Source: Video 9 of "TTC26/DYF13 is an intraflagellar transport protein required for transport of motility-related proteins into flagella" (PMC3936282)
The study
The authors examine TTC26/DYF13 in mouse cells, zebrafish and the green alga Chlamydomonas reinhardtii, asking what it does in cilia and flagella and how it relates to intraflagellar transport (IFT), the transport of multiprotein particles along the axoneme.

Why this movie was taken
It is the control for a comparison with dyf13 mutant cells, which are filmed separately. The living C. reinhardtii cell has normal DYF13 and is in a fla3 mutant background, which lacks the endogenous KAP protein; it expresses KAP-GFP instead. KAP is a subunit of the IFT motor kinesin-2, so the white signal reports where this motor subunit is in the flagella. Imaging is by TIRF microscopy, single channel, one panel, with the printed labels "Control" and "KAP-GFP". 400 frames at 20 frames per second, 20 s in total, played at real-time speed. There is no scale bar or clock in the frames, and the flagellar base and tip are not labelled.

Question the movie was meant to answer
How does the KAP-GFP signal behave along the flagella of a control cell over time: does it move, and if so in which direction, how fast and how often?

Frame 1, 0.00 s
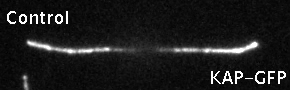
A living Chlamydomonas cell has its two flagella pressed against the glass, pointing in opposite directions. The cell body probably sits over the dim gap between them, so the bases would face the gap and the tips would be the outer ends. Each flagellum is built on a microtubule axoneme, with IFT trains running between it and the membrane. From other work, heterotrimeric kinesin-2 (two motor subunits plus KAP) hauls trains carrying tubulin and other cargo to the tip at about 2 µm/s, and dynein-1b brings trains back. Kinesin-2 in this alga detaches at the tip and returns largely by diffusion (PMC5662288). Here KAP-GFP replaces the missing KAP, so its signal maps the motor, and the movie asks whether normal DYF13 goes with regular motor traffic.

At this moment the motor is loaded into both flagella almost to their ends. KAP-GFP forms uneven bright stretches and spots, as expected if several trains share each axoneme, over a continuous signal that could include diffusing motor. One distal segment is nearly solid to its rounded tip, perhaps from overlapping trains or motor awaiting return. The fading toward the presumed bases could reflect flagella rising out of the TIRF field, but motor diffusing from the tip also forms a gradient that falls toward the base (PMC5662288), so both may contribute. A single frame cannot show movement or direction.

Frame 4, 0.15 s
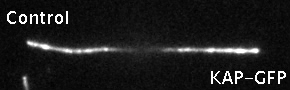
Kinesin-2 appears to be carrying KAP outward already. In the flagellum whose end was bent, a mid-shaft KAP-GFP spot shifts steadily away from the cell over successive frames, and a spot near the opposite tip also edges outward. If each flagellum is a typical 10-12 µm, the mid-shaft spot moves at roughly 2 µm/s, close to known anterograde IFT, but 0.15 s is too short for a reliable speed or train frequency. Another spot, nearer the cell, barely moves, so not all of the motor signal is clearly in transit.

The bent flagellum also straightens its distal end, mostly between 0.05 and 0.10 s. This swing is whole-axoneme movement, not motor transport; a brief axonemal-dynein bend or elastic relaxation as the tip settles on the glass could cause it. The nearly solid distal signal now separates into stretches and a tip spot, favouring several motor clusters there, although changing height in the TIRF field may alter their brightness.

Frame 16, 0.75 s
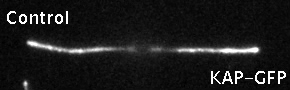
Kinesin-2 is running outward as a file of separate trains. In the flagellum that was bent, the KAP-GFP spot seen earlier moves toward the tip and nearly merges with the tip signal by 0.75 s, while at least two more follow 1-2 µm apart. Assuming an 11 µm flagellum, they travel at roughly 2-3 µm/s, consistent with known anterograde IFT. That spacing implies one to two trains per second, though over too short a window for a true frequency. Bright stretches also shift outward in the opposite flagellum, so both axonemes carry this traffic, and the direction supports the tip assignment.

KAP signal appears near both presumed bases, drifting slowly outward in the flagellum opposite the bent one. New trains may be entering, but a base settling nearer the glass could look similar. No discrete spot clearly returns toward the cell, which fits diffusive motor return without proving it.

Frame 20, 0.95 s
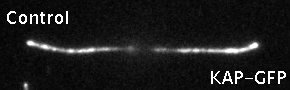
Kinesin-2 keeps hauling separate trains outward while one axoneme bends beneath them. In the flagellum that stays gently curved, the mid-shaft KAP-GFP spot advances about half a micrometre in 0.2 s, roughly 2-2.5 µm/s if the flagellum is 11 µm long. The signal behind it resolves into a following spot, and the distal stretch separates into a tip spot and another just behind. The first could be motor held at the tip and the second an arriving train.

In the opposite flagellum, the large distal cluster also shifts outward, mostly before 0.85 s, with a thinner stretch between it and the tip. Its distal end swings progressively sideways, with the tip moving about half a micrometre. Axonemal dynein or shifting adhesion to the glass could drive this, but the bend makes train speed there less certain. The tip stays bright, so it probably remains near the glass. No spot clearly travels back toward the cell.

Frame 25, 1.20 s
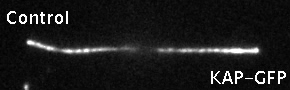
The axoneme in the flagellum that had been swinging sideways suddenly straightens while kinesin-2 transport continues. Its distal end stays bent through 1.15 s, then lies in line with the shaft by 1.20 s, the tip crossing about half a micrometre in one 50 ms step. A slow swing followed by such a snap fits a tip that was held by glass adhesion and then let go, releasing elastic strain, although a dynein-driven bend is not excluded.

Along both flagella, KAP-GFP spots keep advancing. In the gently curved one, shaft spots move about half a micrometre outward, close to 2 µm/s if it is 11 µm long. In the straightened one, a mid-shaft spot covers slightly more, and several spots now stand about 1-2 µm apart. The patch near the curved flagellum's presumed base also shifts outward at a similar rate, strengthening the case for an entering train. Motor signal persists at both tips, and no spot clearly returns.

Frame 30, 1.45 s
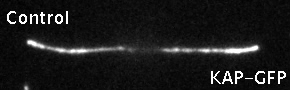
The straightened flagellum is still flexing at its distal end while kinesin-2 transport continues. Its tip drifts to one side by 1.30 s, fading and blurring through 1.35 s, then jumps about half a micrometre to the other side by 1.40 s, bright again. Recovery within 50 ms means the KAP did not leave; the tip probably lifted out of the TIRF field and settled back. Crossing the straight position weakens my earlier simple release explanation, because viscous drag prevents elastic overshoot. Active dynein bending, perhaps with intermittent adhesion, fits better.

In both proximal shafts, a KAP-GFP spot advances steadily outward by about 0.5-0.6 µm, roughly 2-2.5 µm/s for 11 µm flagella. The one in the curved flagellum continues the presumed entering train. The large cluster behind the flexing tip, however, makes no clear outward progress. It may contain paused motor, or successive trains passing where the axoneme lies closest to the glass.

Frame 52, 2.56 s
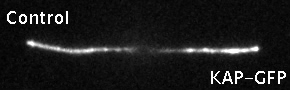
Kinesin-2 carries two trains outward along the flexing flagellum without a visible pause, giving the clearest run so far. Their KAP-GFP spots advance about 2.1 and 2.5 µm from 1.65 to 2.56 s, or roughly 2.3 and 2.7 µm/s if the flagellum is 11 µm long. The leader pulls slightly ahead, so each train probably moves on its own motor team. Behind the second, the proximal shaft stays dim, with no comparably bright train following for nearly a second.

The gently curved flagellum, in contrast, gains new spots near its presumed base, and by 2.56 s three follow one another about 1.2 µm apart. Train entry therefore seems irregular and not synchronised between flagella, although TIRF could hide weak trains near the bases.

The distal stretch behind the flexing tip stays bright, yet a peak within it moves about 2.2 µm outward at roughly 2.4 µm/s. Passing trains, rather than a paused pool, therefore account for at least part of its brightness. Neither tip visibly accumulates KAP, so motor may leave as it arrives; the absence of clear returning spots fits diffusive return.

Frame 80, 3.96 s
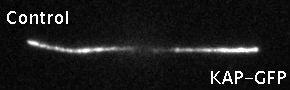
Kinesin-2 carries the same two trains into the distal part of the flexing flagellum. Their KAP-GFP spots each advance about 2.2-2.4 µm by 3.51 s, roughly 2.3-2.6 µm/s on the 11 µm assumption. Neither visibly stalls, and by 3.96 s they blend into one distal stretch.

The earlier distal cluster moves into the tip signal and the leading train takes its place, so the persistent brightness there is mainly successive trains, perhaps enhanced by closeness to the glass.

Behind them the lull in the proximal shaft ends. A faint spot appears near the base by about 2.8 s, creeps outward until roughly 3.2 s, then brightens and runs at about 2.3 µm/s, with further spots entering behind it. The dim proximal shaft was therefore not empty of traffic; trains probably differ in motor load.

In the curved flagellum, a proximal spot also advances at this rate until about 3.0 s, while its bend stays bright, probably from proximity to the glass. No discrete spot clearly returns, and the flexing tip settles into line with its shaft.

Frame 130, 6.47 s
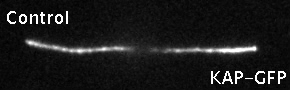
Kinesin-2 now enters the flexing flagellum as a fairly steady series of trains, giving the best estimate of traffic so far. One KAP-GFP spot can be followed from the proximal shaft at 3.96 s into the distal part by about 6.07 s, covering roughly 4.8 µm at 2.3 µm/s if the flagellum is 11 µm long. A later one, emerging near 5.2 s, runs at about 2.4 µm/s. Distinct spots pass the same proximal point about every 0.8 s, or 1.2 per second, a minimum if weak trains are missed. Entry in this flagellum looks less irregular here than I suggested earlier.

In the curved flagellum, the bend brightens and dims as clusters pass outward at roughly 2-2.5 µm/s, so its persistent glow probably combines closeness to the glass with moving trains. Close spacing makes individual matches there less certain.

Despite continued arrivals, neither tip steadily gains KAP, and no discrete return is evident. Motor is probably leaving the tips diffusely, possibly alongside some bleaching.

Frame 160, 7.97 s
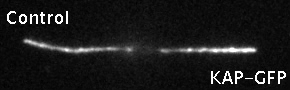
Kinesin-2 keeps up the same outward traffic in both flagella. Behind the bend of the curved flagellum, a pair of KAP-GFP spots stays recognisable from 6.47 to about 7.5 s. The trailing one covers roughly 2 µm, or about 2.1 µm/s if the flagellum is 11 µm long. The two spread apart late in the run, so they are probably separate trains that travelled close together.

In the opposite flagellum, two spots run outward at about 2.3-2.4 µm/s. A newcomer near the base creeps in more slowly, at perhaps 1.7 µm/s, and trails the train ahead by about 2.5 µm, or one second. That interval agrees with the earlier entry estimate. The distal stretch now resolves into individual spots, supporting my reading of it as successive trains.

A compact spot brightens near the curved flagellum's base from 7.72 to 7.97 s with little advance. It could be a loaded train about to depart, or a base settling closer to the glass. No clear return is seen.

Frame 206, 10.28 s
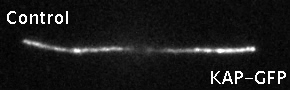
Kinesin-2 carries one strongly labelled train out through the proximal half of the curved flagellum. Its KAP-GFP spot can be followed continuously from the compact spot near the base at 7.97 s, which therefore was a departing train rather than a base settling toward the glass. It starts slowly, reaches full speed after about 8.2 s, and from 8.72 to 10.28 s covers about 3.6 µm at 2.3 µm/s, if the flagellum is 11 µm long, arriving at the bend. It looks brightest on nearing the bend, probably because the axoneme lies closest to the glass there, though overlap with another train is possible.

A second train follows about 2 µm behind by 9.87 s. In the opposite flagellum, two newcomers run out at roughly 2.3-2.5 µm/s, also about one second apart, supporting the earlier entry estimate. Neither tip gains KAP and no spot clearly returns, so anterograde delivery still appears balanced by motor loss that is not visible as returning trains.

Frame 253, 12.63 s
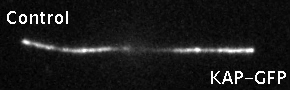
Kinesin-2 brings a new group of motor into the straighter flagellum, then entry there falls quiet. KAP-GFP gathers near the base from about 10.3 s and leaves by 11.2 s as a broad patch, about 1.2-1.4 µm long at 11.43 s. While it advances about 2.5 µm by 12.63 s, at 2.1 µm/s if the flagellum is 11 µm long, it tightens into a compact mid-shaft spot. This strong spot may therefore be several close trains that overlap rather than one heavily loaded train. Strong spots occupy the same mid-shaft position at about 10.3, 11.4 and 12.6 s, one every 1.2 s, with weaker ones between. Behind the last, however, the proximal shaft dims after about 11.4 s and no distinct new train appears, although trains too faint or too far from the glass could be missed.

In the curved flagellum, the strong spot disperses from the bend by 10.68 s, so its peak there was at least partly a passing train. A compact spot near the base at 11.43 s has gone by 11.83 s, with signal now about 1 µm farther out. This is probably another departure, and a fainter basal spot follows by 12.63 s. Both tips stay bright without lasting gain, and no spot clearly returns.

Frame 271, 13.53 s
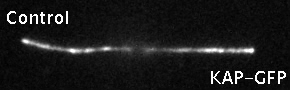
Kinesin-2 sends the faint basal KAP-GFP spot of the curved flagellum out as a train. It appears to advance about 1.9 µm by 13.53 s, or 2.1 µm/s if the flagellum is 11 µm long, favouring departure over a settling base. Its signal strengthens along the way, probably as the axoneme comes closer to the glass. Ahead of it, the cluster at the bend shifts outward and resolves into two spots.

In the straighter flagellum, the strong mid-shaft spot stays compact until 12.93 s, then lengthens from roughly 0.6 to 1.7 µm while moving outward. Its front runs at about 2.5 µm/s and its rear lags. This supports overlapping trains that have separated again, although a following train closing the gap could also contribute.

Another spot appears near this flagellum's base at 13.23 s and creeps outward. It ends a lull of nearly two seconds in which no distinct train was seen entering there, so departure from the base is uneven even though trains in transit keep a steady pace. The tip brightens briefly, consistent with an arrival, but does not keep gaining motor, and no discrete return is clear.

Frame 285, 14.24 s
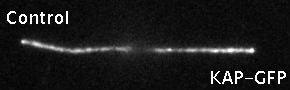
Kinesin-2 launches the basal KAP-GFP patch of the straighter flagellum as another outward run. The patch barely advances at first, then by 14.14 s resolves into a compact leading spot and a fainter one close behind. Its front covers about 1.2-1.6 µm over the interval, near 2 µm/s for an 11 µm flagellum. The slow start could be trains waiting at the base, since other work finds that trains queue there before release (PMC5451262), or an axoneme tilted too far from the glass to show its leading train.

Farther out, the lengthened cluster keeps moving at roughly 2.0-2.3 µm/s. Its front fades into the distal signal, leaving one compact spot with another about 1.5 µm behind, which supports the view that several trains had overlapped.

In the curved flagellum, the bend loses its bright clusters and the distal shaft brightens, as expected if trains moved on, while fresh signal gathers near the base. The proximal spot followed earlier weakens within 0.1 s, but a spot reappears about 1 µm farther out by 14.0 s, where its train should be. It was therefore probably dimmed by focal height or overlap rather than disbanded. Neither tip accumulates KAP, and no clear return appears.

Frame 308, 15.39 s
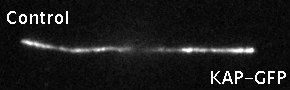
Kinesin-2 runs a close group of trains out along the straighter flagellum. The compact KAP-GFP spot that had just departed leads at about 2.3 µm/s, if the flagellum is 11 µm long. At 14.84 s two brighter spots follow it, each about 0.7 µm apart. By 15.39 s these two have merged into one intense mid-shaft cluster, while the leader has dimmed but still runs about 0.8 µm ahead. The trains therefore entered already close together, and small differences in speed could have let the rear ones overlap. This supports the idea that strong spots need not be single heavily loaded trains. Closeness to the glass may add brightness. The proximal shaft behind dims, but a faint spot is already moving out there by about 15.0 s, so entry has weakened rather than stopped.

In the curved flagellum, the signal gathered near the base yields a strong spot that runs out at about 2.2 µm/s from 14.64 s and, though somewhat dimmer, is still moving at 15.39 s. A distal cluster advances similarly into the tip region, which becomes one bright stretch, consistent with an arrival. No discrete return is clear.

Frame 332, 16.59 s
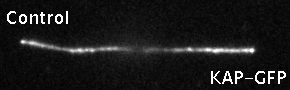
Kinesin-2 carries the bunched trains through the distal half of the straighter flagellum without stalling. Their main KAP-GFP peak advances about 2.6 µm, or 2.2 µm/s if the flagellum is 11 µm long. The smaller leading spot keeps roughly 0.8 µm ahead until about 16.2 s, when the signals blend, and by 16.59 s a fainter spot stands behind the main peak. Several close, repeatedly overlapping trains explain this best, although matching individual spots is uncertain.

The faint train already moving behind them brightens as it crosses the proximal shaft and reaches the cluster's former mid-shaft position by 16.59 s, at about 2.2-2.3 µm/s. The lull in entry was therefore brief, and the 1.2 s spacing matches the earlier interval.

In the curved flagellum, a proximal spot runs toward the bend at about 2.4 µm/s. Its bright distal stretch thins to a compact tip spot, as does the other flagellum's, so motor probably leaves the tip regions despite continued delivery. No discrete return is clear.

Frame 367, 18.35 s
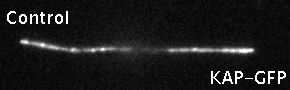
Kinesin-2 delivers the bunched trains to the tip region of the straighter flagellum, where they compact against the end. Their KAP-GFP peak first advances at about 2 µm/s, assuming an 11 µm flagellum, but averages only 1.6 µm/s by 18.35 s. The bright distal stretch shortens from nearly 3 to about 1.3 µm between 17.44 and 18.35 s. Probably the leading trains reach the tip and stop while those behind close up, leaving motor briefly concentrated before release. A slowing of individual trains is also possible.

The train behind the bunch does not slow as clearly: its spot runs from mid-shaft to the rear of the distal cluster, about 3.7 µm at 2.1 µm/s. Two later spots follow from the proximal shaft at 2.0-2.2 µm/s, before the basal signal dims again.

In the curved flagellum, a proximal spot emerges and runs out at about 2.2 µm/s from 17.74 s, and distal signal advances into the tip region. No discrete return is clear in either flagellum.

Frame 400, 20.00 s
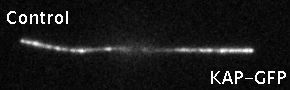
Kinesin-2 is still sending trains outward as the movie ends. In the straighter flagellum, one KAP-GFP spot moves out at every sampled moment from 18.65 to 20.00 s, covering about 2.9 µm at 2.1 µm/s if the flagellum is 11 µm long. A second follows 1.2-1.8 µm behind at a similar average speed, though unevenly, and faint signal gathers near the base too late to show whether it departs. The tip region absorbs the bunched trains without lasting build-up, and its signal spreads more evenly, consistent with motor release.

In the curved flagellum, a distal cluster advances only about 0.4 µm from 18.90 s onward. It may be slowed motor or successive unresolved trains.

Overall, this control cell shows outward KAP traffic at about 2-2.5 µm/s, with at least one distinct train per second in each flagellum, and no coherent return. The lack of tip build-up fits diffusive motor loss but does not demonstrate it: the whole flagellar signal has fallen by about a sixth to a quarter, probably from bleaching, and the brightest tip signal is clipped, so some gain could be hidden. DYF13's contribution can be judged only against the mutant.

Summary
This *Chlamydomonas* cell uses heterotrimeric kinesin-2 to haul IFT trains along the axonemes from base to tip. KAP-GFP marks the motor, not the cargo. At 0.00 s, motor already fills both flagella. From 0.15 s its spots move outward, and by 0.75 s several follow one another in single file. Traffic continues to 20.00 s in both flagella, even while one distal axoneme flexes and straightens (0.05-1.45 s).

Trains keep entering near the bases, but unevenly. In the curved flagellum a strong one departs at about 8 s and reaches the bend by 10.28 s. In the straighter flagellum entry is quiet from about 11.4 to 13.2 s, then a close group departs, two of its members merge at mid-shaft by 15.39 s, and the group compacts near the tip by 18.35 s. That concentration then evens out. Neither tip shows lasting build-up, so motor probably leaves about as fast as it arrives, although total signal falls by roughly a fifth, probably from bleaching, and clipped tip signal could hide some gain. From other work, kinesin-2 detaches at the tip and diffuses back (PMC5662288). This movie is compatible with that but does not show it.

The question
KAP-GFP moves, and all clearly followed spots travel from the presumed base to the tip. Most run at about 2-2.5 µm/s, assuming 11 µm flagella because there is no scale bar. Over the whole movie about 20-27 distinct trains pass in each flagellum, or 1.0-1.35 per second; strong ones pass mid-shaft every 1.2 s between 10.3 and 12.6 s. The best runs are 1.65-2.56, 3.96-6.07, 7.97-10.28 and 18.65-20.00 s.

The movie answers movement and direction clearly, but speed and frequency only partly. Overlap and weak basal signal make the frequency a minimum. No coherent return appears at any speed, whereas the study's IFT27-GFP control cell shows returning trains clearly when examined in the same way. Motor that returns diffusely or very faintly would still be missed. DYF13's role needs the mutant comparison.

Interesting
1. Train entry is uneven while transit speed is steady. In the straighter flagellum a lull of nearly two seconds (about 11.4-13.2 s) precedes the strongest group, whose rear members merge (14.84-15.39 s) while the leader stays about 0.8 µm ahead until 16.2 s. Trains may accumulate at the base and leave together; in other work they queue there (PMC5451262). I am fairly confident of the lull and the group, less so of the cause, because weak trains near the base may be out of the TIRF field. Longer recordings with an IFT-protein label alongside KAP would test whether longer waits precede larger releases.

2. Both tips shift roughly half a micrometre in the same direction, mostly between about 4 and 13 s, toward the curved flagellum's tip. This could be slow gliding, which in other work involves dynein-1b pulling on adhered IFT trains (PMC3679542), or stage drift. I am confident of the shift but not its cause. Fixed beads and dynein-1b inhibition would test it. A neighbouring flagellum withdraws faster, by about 1 µm in the first 2 s, perhaps gliding separately.

3. The distal axoneme crosses its straight position at 1.20-1.45 s without visibly stopping transport. Active bending is likely but unproven, since intermittent adhesion may contribute. Filming a paralysed axonemal-dynein mutant would distinguish them.

